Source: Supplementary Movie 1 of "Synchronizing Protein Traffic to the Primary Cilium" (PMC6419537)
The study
The authors tag ciliary membrane proteins with conditional aggregation domains (CADs), which hold newly made protein in the endoplasmic reticulum (ER) as aggregates. Adding the small molecule D/D-solubilizer dissolves the aggregates and releases the protein as one cohort, whose transport is followed in MDCK (dog kidney epithelial) cells.

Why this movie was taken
To test whether transport can be monitored in live cells. Polarized MDCK cells on glass-bottom dishes were co-transfected with CAD4-SSTR3-GFP (somatostatin receptor 3) and 5HT6-tdTomato, a marker of the primary cilium. Spinning disc confocal, 100X objective, single plane at the level of the cilium. Top left: 5HT6-tdTomato (grey). Top right: SSTR3-GFP (grey). Bottom right: the GFP channel in false colour ("heat"). Bottom left: false-colour magnification of a selected GFP area ("mag."; its exact position is not marked). Printed clock in minutes, 0 to 61 over about 20 frames; solubilizer was added at 0 min according to the matching figure. Scale bar 5 µm.

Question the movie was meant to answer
How does the distribution of SSTR3-GFP, relative to the cilium marker, behave over time after release from the ER?

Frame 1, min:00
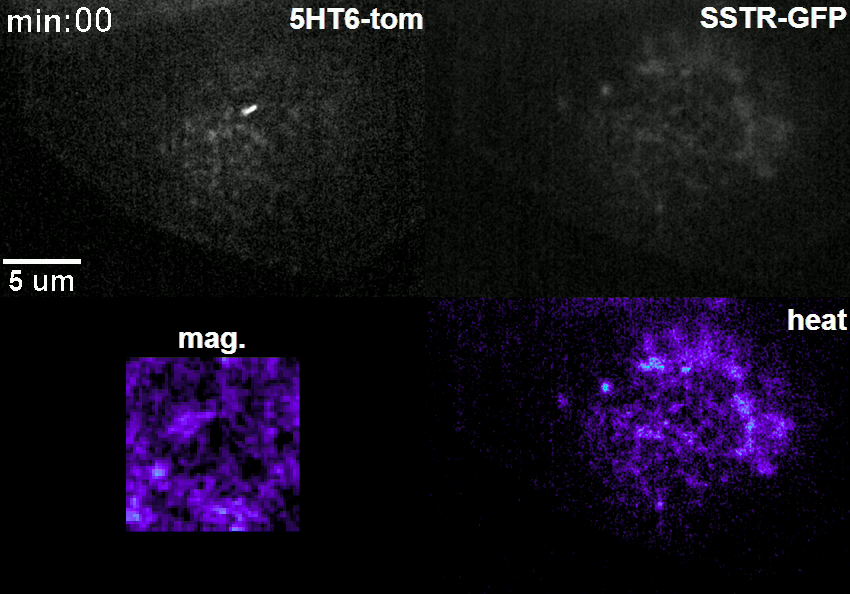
The primary cilium is a microtubule-based antenna on the apical surface of a polarized MDCK cell. Its membrane is continuous with the plasma membrane, but a transition zone at the base restricts what enters. SSTR3, a G-protein-coupled receptor, is made in the ER and normally passes through the Golgi and post-Golgi carriers. It then reaches the cilium either by delivery near the base or by lateral entry from the surrounding plasma membrane, with help from adaptors such as TULP3 and the BBSome in other studies. Here the CAD tag holds SSTR3 in the ER as aggregates, so solubilizer should send out one synchronized cohort whose arrival can be timed.

At time zero the cell already has a cilium: 5HT6-tdTomato marks one bright rod about 1 µm long in this plane, probably only part of its length if it is tilted. Fainter 5HT6 puncta around it may be carriers or apical membrane. SSTR3-GFP shows no comparable enrichment at that site. It is weak and mottled across the cell, with a few brighter spots, as expected if most receptor is still retained, largely in ER below this apical plane. The magnified area holds a faint slanted streak that barely exceeds its surroundings, so any ciliary SSTR3 is minimal.

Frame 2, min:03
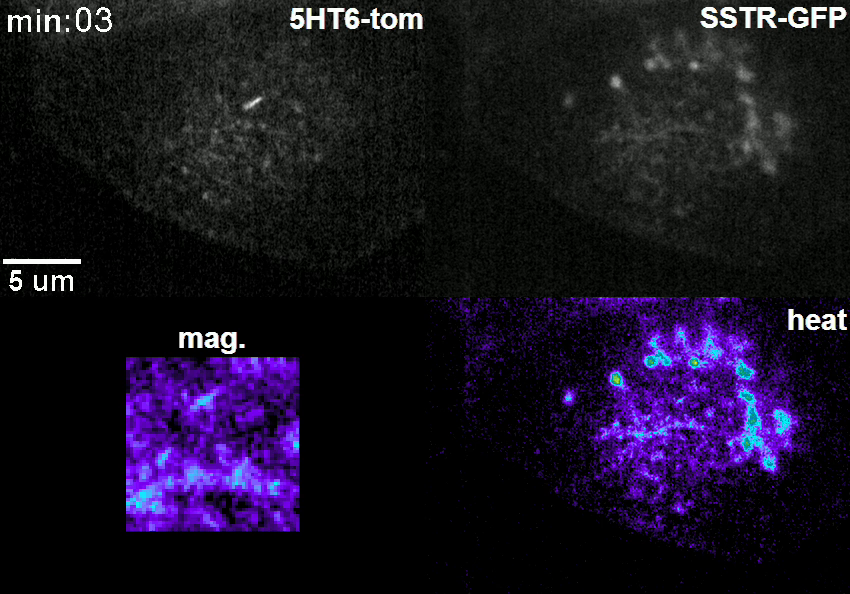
Three minutes after solubilizer, SSTR3-GFP is still mostly inside the cell body, but it now stands out as a chain of bright clumps arching around the cilium area and a thin band running below the cilium. Most of these sites were already faintly visible at time zero. They may be ER clusters or aggregates, or receptor gathering at ER exit sites or early Golgi as aggregates dissolve. However, the cilium and the clumps have shifted together, and the 5HT6-tdTomato rod looks thinner and slightly longer, so a small change in focus could account for much of the sharpening.

In the magnified area the slanted streak is brighter and narrower. It parallels the 5HT6 rod and lies at about the matching distance from the band, so it is probably the cilium. A trace of SSTR3 there this early is unlikely to be the released cohort, since passage through the Golgi usually takes longer; leaked receptor, tdTomato bleed-through or better focus are likelier. Ciliary arrival is not yet established.

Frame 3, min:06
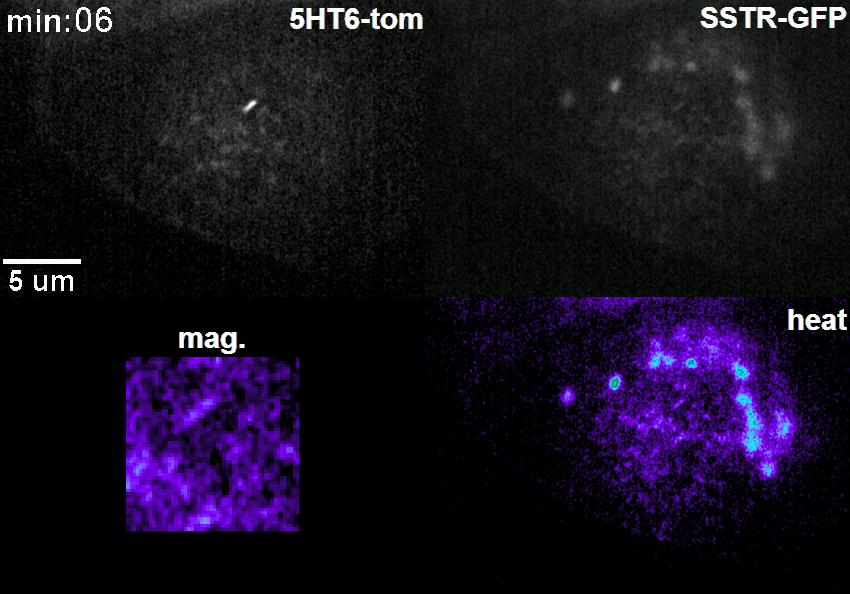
SSTR3 has not visibly built up in the cilium by six minutes, and most of the detectable receptor is still inside the cell. The faint GFP streak lies at the position and angle of the 5HT6-tdTomato rod, which strengthens the case that it is the cilium. Its sharp core has dimmed since three minutes, but the signal summed along the rod is about the same at 0, 3 and 6 minutes. The earlier brightening was therefore mostly focus, over a constant trace of receptor that probably escaped retention before release, or a little tdTomato bleed-through.

The chain of SSTR3 clumps keeps its arrangement but has dimmed, while the thin band below the cilium has broken into diffuse mottling. Dissolving aggregates would be expected to spread receptor through the ER membrane in this way, and some could already be leaving for the Golgi. However, the 5HT6 rod also looks shorter and the 5HT6 puncta are softer, so a focus change could explain much of the loss, with some bleaching. The persisting clumps suggest that, if release has begun, it is incomplete, or that they are compartments holding receptor in transit.

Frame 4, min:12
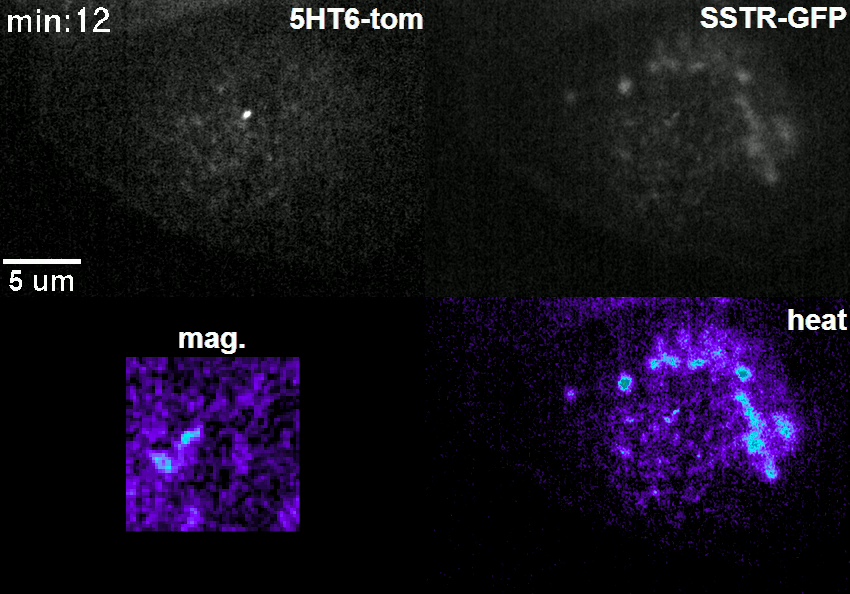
SSTR3 at the cilium is now gathered into a short, distinct streak, but the amount there has not clearly risen. The 5HT6-tdTomato rod has shrunk from about 1 µm to a compact dot and shifted about 0.6 µm, and the GFP streak follows it. Summed over the cilium, the GFP signal is about what it was along the whole rod at 0 to 6 minutes. A cilium tilting upright, or a different section through it, would concentrate a constant trace of receptor in this way, so arrival is not yet shown. Timing also argues for caution: in HeLa cells a released secretory cargo reached the Golgi within 10 minutes and was mostly secreted only by about 35 (PMC6605799).

A second SSTR3 spot lies about 0.7 µm away, toward one end. It has a matching 5HT6 signal, so both receptors share this structure. It could be an apical vesicle, membrane near the ciliary base, or another stretch of a bent cilium, and this plane does not show which end is the base. Other small SSTR3 puncta overlap 5HT6 puncta too, as expected for shared carriers or apical membrane, while the large clumps remain, so most detectable receptor is still inside the cell.

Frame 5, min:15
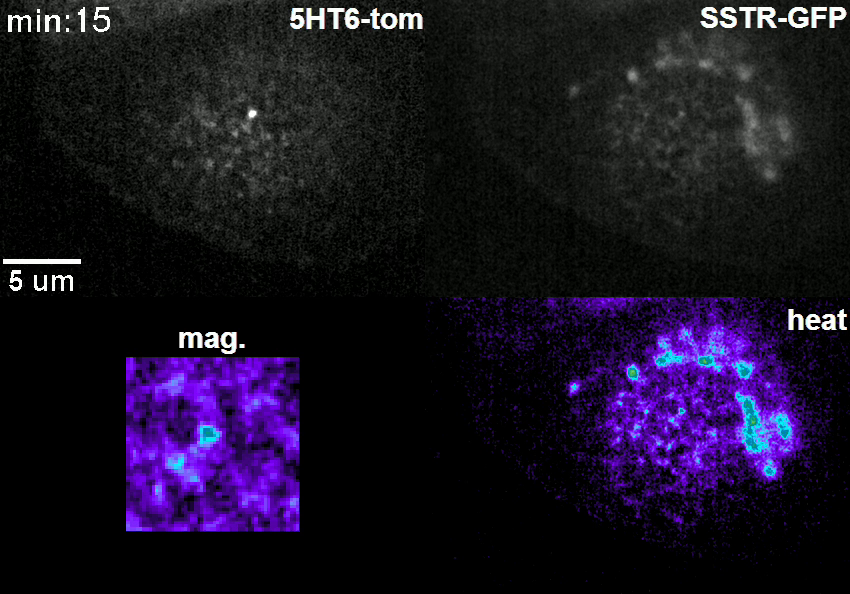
SSTR3 stays at the cilium as a brighter, compact spot on the 5HT6-tdTomato dot, after the cilium shifted by about 0.4 µm. The summed signal is now higher than at 0 to 12 minutes, which would fit the first receptor arriving, but the mottling around it has brightened as well, so the gain is within what the surroundings could add. The amount is still tiny.

The neighbouring SSTR3 spot persists at a similar distance and again coincides with a 5HT6 signal, so it is more likely attached to or near the cilium than a carrier passing by. It may be shared apical membrane or endosomes close to the ciliary base.

SSTR3 puncta also become more numerous across the area around the cilium, as expected if carriers or receptor at the apical surface were increasing. But 5HT6 puncta, which the solubilizer does not release, sharpen there too, and many of the two sets overlap. The focal plane has therefore probably moved onto apical membrane or vesicles, which could also inflate the ciliary spot. The large SSTR3 clumps have brightened rather than emptied, through focus or possibly receptor collecting in the Golgi, so most detectable receptor remains inside the cell.

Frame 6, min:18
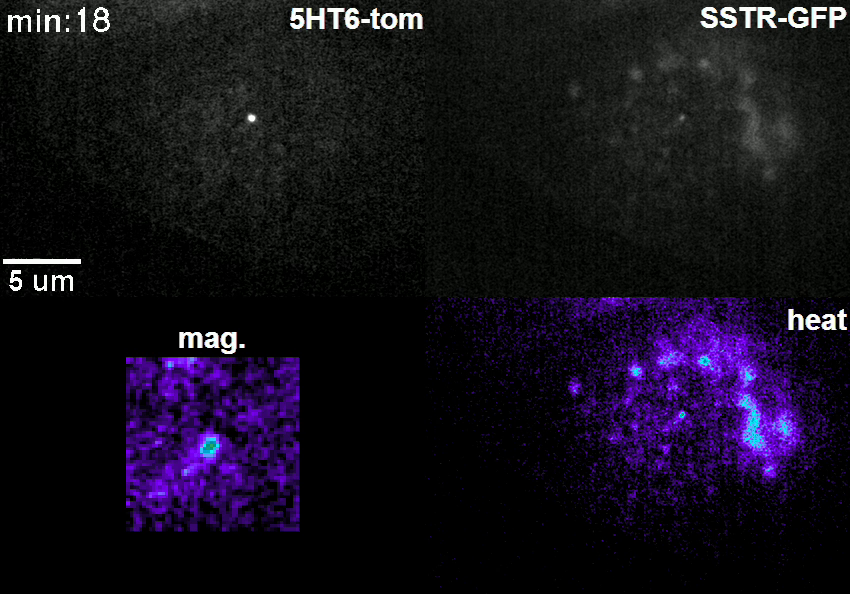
SSTR3 remains at the cilium for a third time point and now stands out from the rest of the apical region. Its GFP spot moved together with the 5HT6-tdTomato dot by about 0.3 µm while the clumps hardly moved. The summed ciliary signal is as high as at 15 minutes although the surrounding puncta and large SSTR3 clumps faded. Apical membrane or vesicles coming into focus therefore cannot explain it. Bleed-through is also unlikely to be the whole cause, because relative to 5HT6 the ciliary GFP is nearly twice that on the time-zero rod. Early entry is now more convincing, though the amount is small and better focus on the cilium could contribute.

The 5HT6 puncta have almost vanished too, so the plane has probably left the apical surface, perhaps upward along the cilium. The dimmer clumps are thus not evidence that the ER or Golgi has emptied. The neighbouring spot, which carried both SSTR3 and 5HT6, has faded along with these puncta to a faint tail. That fits an apical vesicle or membrane near the ciliary base dropping out of focus, although a tilted shaft remains possible.

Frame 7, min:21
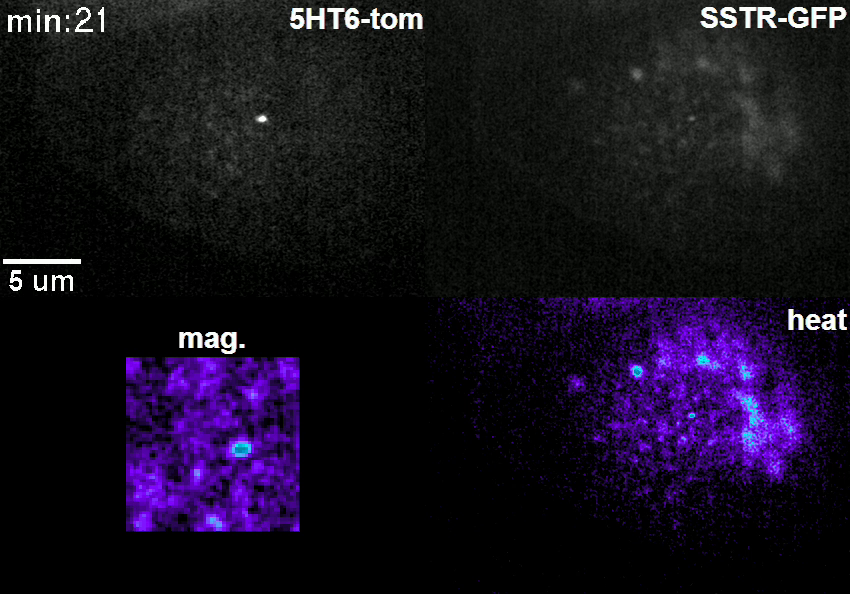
SSTR3 stays at the cilium for a fourth time point, but the amount there has not climbed. The cilium moved about 0.7 µm, its largest shift so far, while the SSTR3 clumps barely moved, and the ciliary SSTR3 spot followed by nearly the same distance. Both the 5HT6-tdTomato and GFP signals also stretched in the same direction, so this SSTR3 is almost certainly on the cilium rather than in a passing carrier. The axoneme has probably tilted or swayed, showing slightly more of its side. The ciliary SSTR3 signal is down by about a third while 5HT6 is steady, so tilt or focus can still move it about as much as any entry so far, and some exit cannot be excluded.

The faint tail no longer joins the ciliary spot, so its link to the shaft or base remains uncertain. Fine SSTR3 mottling has returned around the cilium, possibly carriers or surface receptor, but weak 5HT6 puncta return with it, pointing again to focus near the apical membrane. The large SSTR3 clumps mostly blur while one sharpens, so they show no clear emptying, and most detectable receptor is still outside the cilium.

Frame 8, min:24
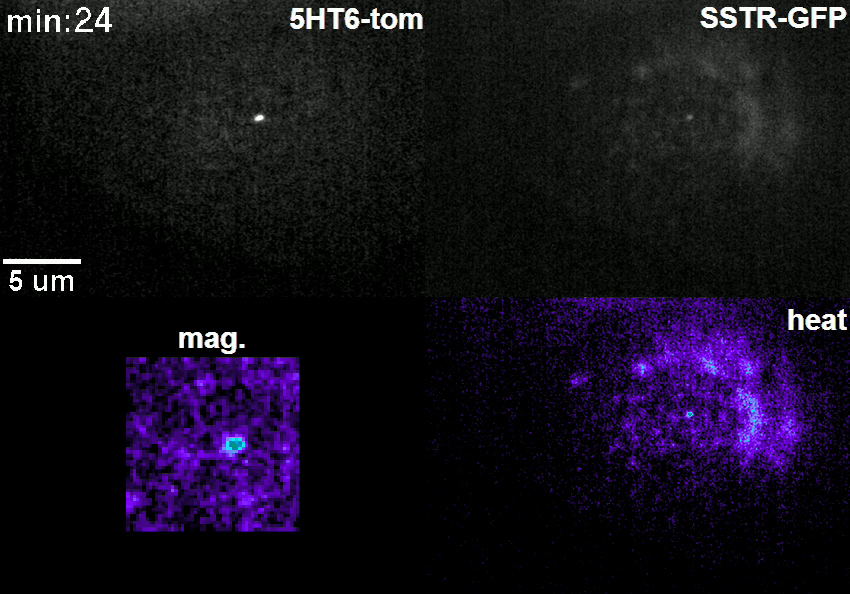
SSTR3 holds its place in the cilium for a fifth time point, and the amount there has returned to its 18-minute level, with no net gain. The cilium swayed back only about 0.2 µm, carrying the SSTR3 spot with it. The spot is slightly brighter at its centre than at 21 minutes, with a weak shoulder that follows the slant of the 5HT6-tdTomato rod, as expected for receptor spread along a tilted ciliary membrane. The earlier dip was thus probably optical, and any entry through the gated base over these six minutes was too slow to measure.

Elsewhere, fine SSTR3 puncta around the cilium faded again and the large clumps lost their sharp edges, including a compact one that had stood out at 21 minutes. Dissolving aggregates or export from the ER could do this, but weak 5HT6 puncta faded too, as at 18 minutes, so the plane has probably risen off the apical surface. The persisting arc of diffuse SSTR3 shows that much receptor is still inside the cell.

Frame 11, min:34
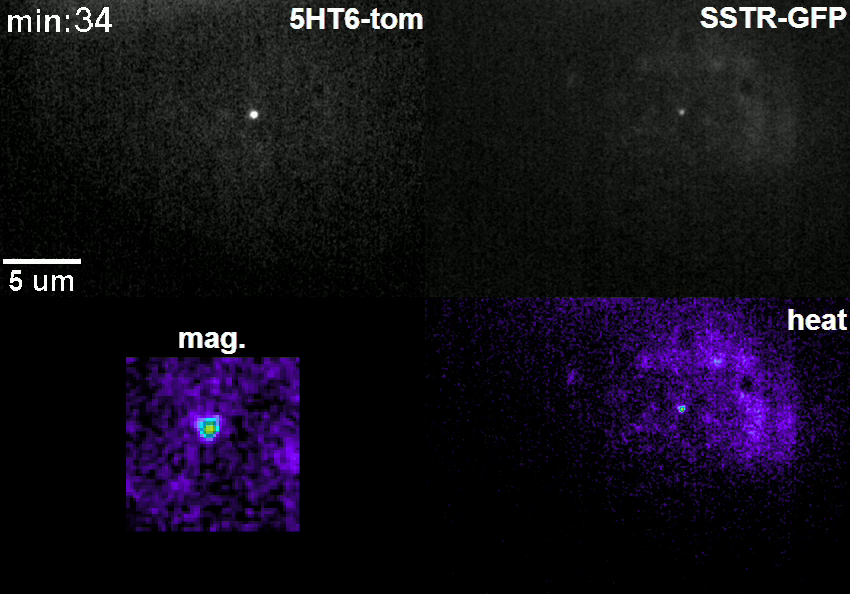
SSTR3 is now accumulating in the cilium. Its GFP spot, still on the 5HT6-tdTomato dot as both shifted about half a micrometre, is clearly brighter at its centre than at any earlier time point. The rise was not smooth: ciliary SSTR3 changed little until 27 minutes, stepped up by about a third by 30 and held there at 34. This timing suits a synchronized cohort emerging from the Golgi and passing the ciliary gate faster than it leaves. Part of the step may be optical, because the 5HT6 dot became round as the cilium turned more end-on, stacking its membrane in one spot. However, the compact cilium at 15 to 18 minutes carried less GFP for the same 5HT6 signal, so real entry is probably contributing.

The last distinct SSTR3 clumps in the arc have merged into a diffuse haze, with a dark round gap that may be a vacuole. Most of that loss came earlier, step by step after 15 minutes, so it did not coincide with the ciliary rise. Aggregate dissolution and export would do this, but 5HT6 puncta faded in parallel, so a higher focal plane could too. Considerable receptor remains in the cell body.

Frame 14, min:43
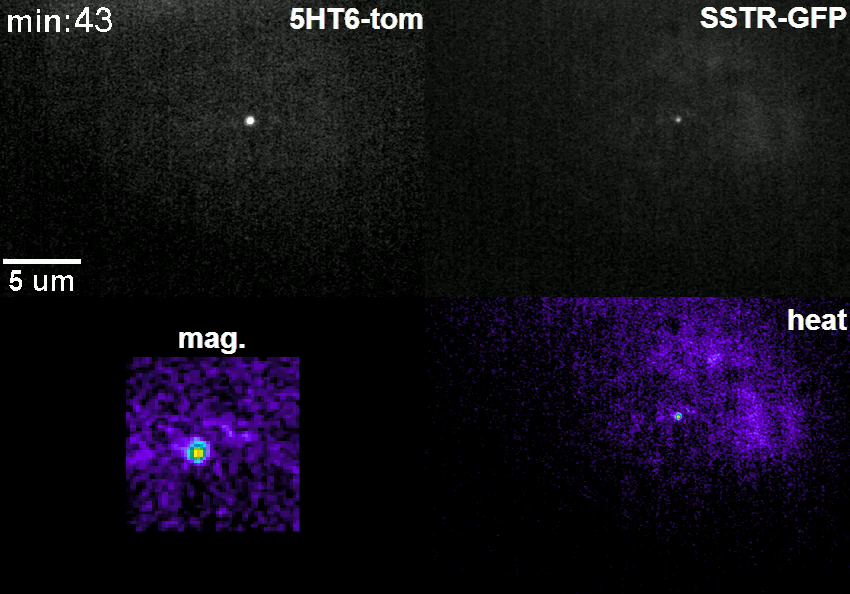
SSTR3 stays in the cilium at the level reached by 30 minutes, with no clear further gain. Its GFP spot followed the 5HT6-tdTomato dot through shifts of half a micrometre or more at 37 and 40 minutes. The cell-body haze shifted much the same way, so the cell or stage moved rather than the cilium alone. Ciliary SSTR3 was steady to 37, dipped by about a fifth at 40 and is now slightly brighter at its centre than before, but 5HT6 brightened by a similar fraction, pointing to focus. The step at 30 may therefore have been followed by a pause, with entry near exit, although bleaching could hide a slow rise.

The SSTR3 haze in the cell body has become smoother, with one weak clump remaining, while its average brightness changed little. This fits aggregates spreading out more than receptor leaving the cell body, but a higher focal plane could also blur the last clumps.

A faint SSTR3 streak appeared about 0.8 µm from the cilium at 40 minutes without a clear 5HT6 counterpart. At 43 a weaker one lies at a similar distance in another direction. They may be one moving carrier, two carriers or receptor near the ciliary base, and the link between them is uncertain.

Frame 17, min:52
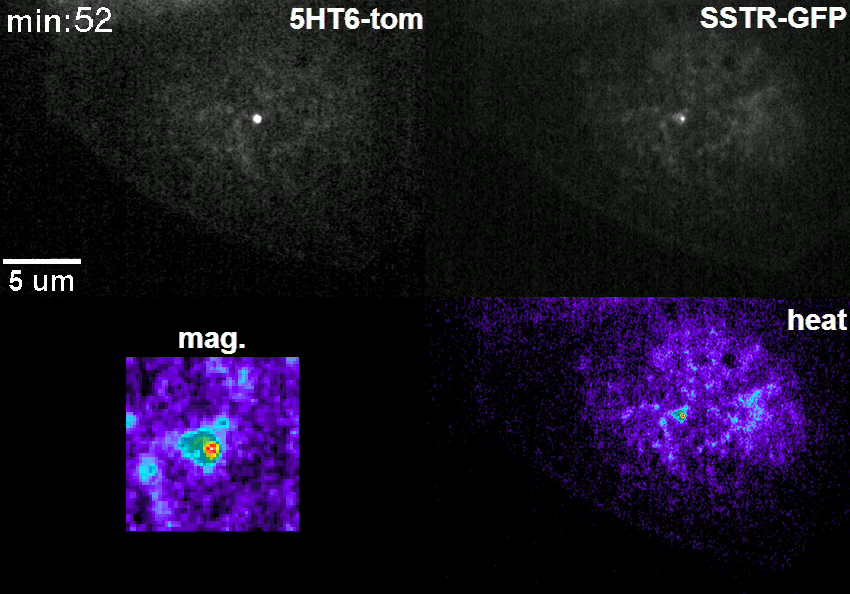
SSTR3 in the cilium has risen well above its earlier plateau, though unevenly. The GFP signal on the 5HT6-tdTomato dot jumped by about two thirds at 46 minutes, fell back part way at 49 as the dot elongated, and is at its brightest at 52. 5HT6 changed far less over the same frames, so more receptor has probably entered. The size of the gain is less certain, because the plane has apparently dropped toward the apical cytoplasm. Cell-body texture and the cell's edge appear in 5HT6 too, and surrounding SSTR3 probably adds to the spot.

The deeper view reveals a patch of SSTR3 just under 1 µm across, abutting the ciliary spot. The 5HT6 dot stays compact, so the patch is probably not shaft. It could be receptor in carriers or recycling endosomes near the ciliary base, awaiting entry or recently retrieved, but one time point cannot give direction.

SSTR3 puncta and a mottled network reappear across the cell, many overlapping 5HT6 texture, and the cell body is about as bright as at 6 to 12 minutes. The earlier dimming was thus largely focus, and considerable receptor remains there. The bright clumps of the arc have not come back with the haze, which suggests that they really did disperse.

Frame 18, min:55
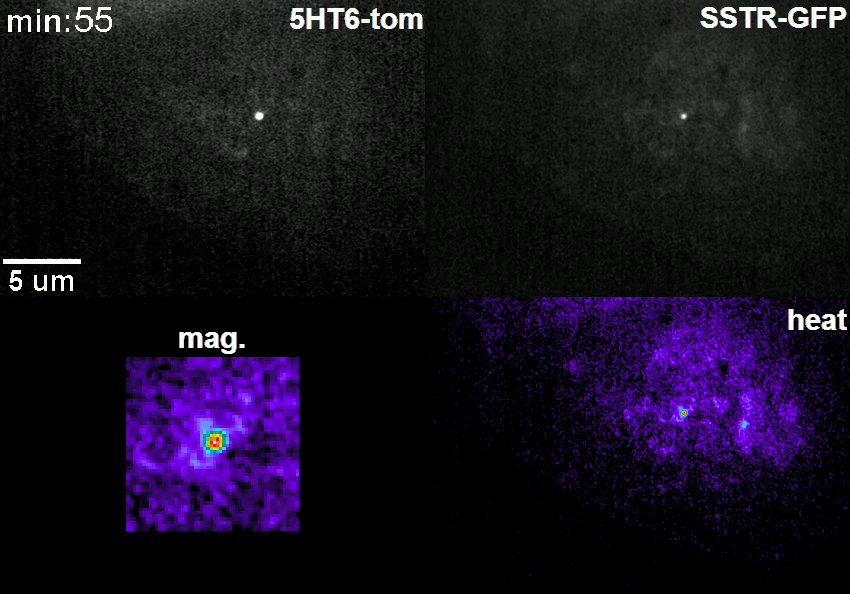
SSTR3 keeps its high level in the cilium even though the cell-body signal around it has dropped. The GFP spot moved with the 5HT6-tdTomato dot by about 0.2 µm, and its centre is as bright as at 52 minutes or slightly broader. The earlier concern that surrounding receptor had inflated the 52-minute peak is therefore weaker: most of that signal belongs to the cilium. The gain over this interval is too small to show continued entry, so influx and exit may be nearing balance.

The SSTR3 patch beside the cilium has shrunk to faint wisps. Its receptor could have entered the cilium or moved off in carriers, but the cell's edge and texture faded in 5HT6 too, so the plane has probably risen above the patch again. That would place it in the apical cytoplasm or membrane near the ciliary base rather than on the shaft. One compact SSTR3 clump and a diffuse haze persist in the cell body, so receptor clearly remains outside the cilium.

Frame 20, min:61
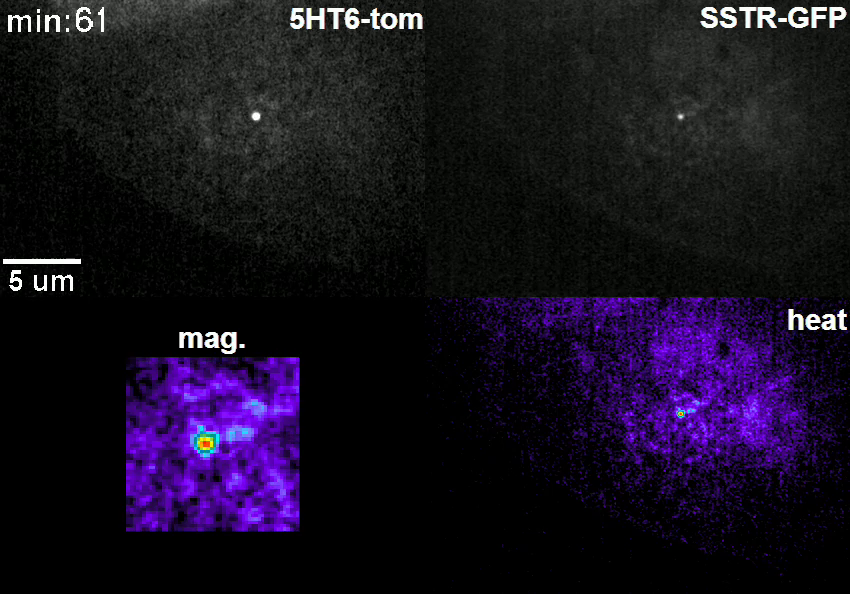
SSTR3 remains concentrated in the cilium an hour after release, but it is no longer measurably accumulating. Its GFP spot kept its peak at 58 minutes, then dimmed by somewhat over a tenth by 61, still on the 5HT6-tdTomato dot as both shifted about 0.2 µm. A plateau would fit entry balanced by exit or a dwindling supply of released receptor, though tilt, focus or bleaching could cause a dip this small.

At 58 minutes, SSTR3 briefly extended from one side of the spot, possibly tilted shaft or receptor near the base. By 61 that extension had shrunk, and faint wisps lay about 0.8 and 1.3 µm away. The nearer one has no clear 5HT6 counterpart, while the farther one does, so the two may be different compartments. They may be carriers or endosomes, but their direction is unknown.

The last compact SSTR3 clump has blurred into haze, so some receptor remains in the cell body. Overall, this cilium went from a bare trace of SSTR3 to a persistent pool, rising from about 15 to 18 minutes, again by 30 and most strongly after 43. That fits released receptor arriving, although one cell without an untreated control cannot prove solubilizer dependence.

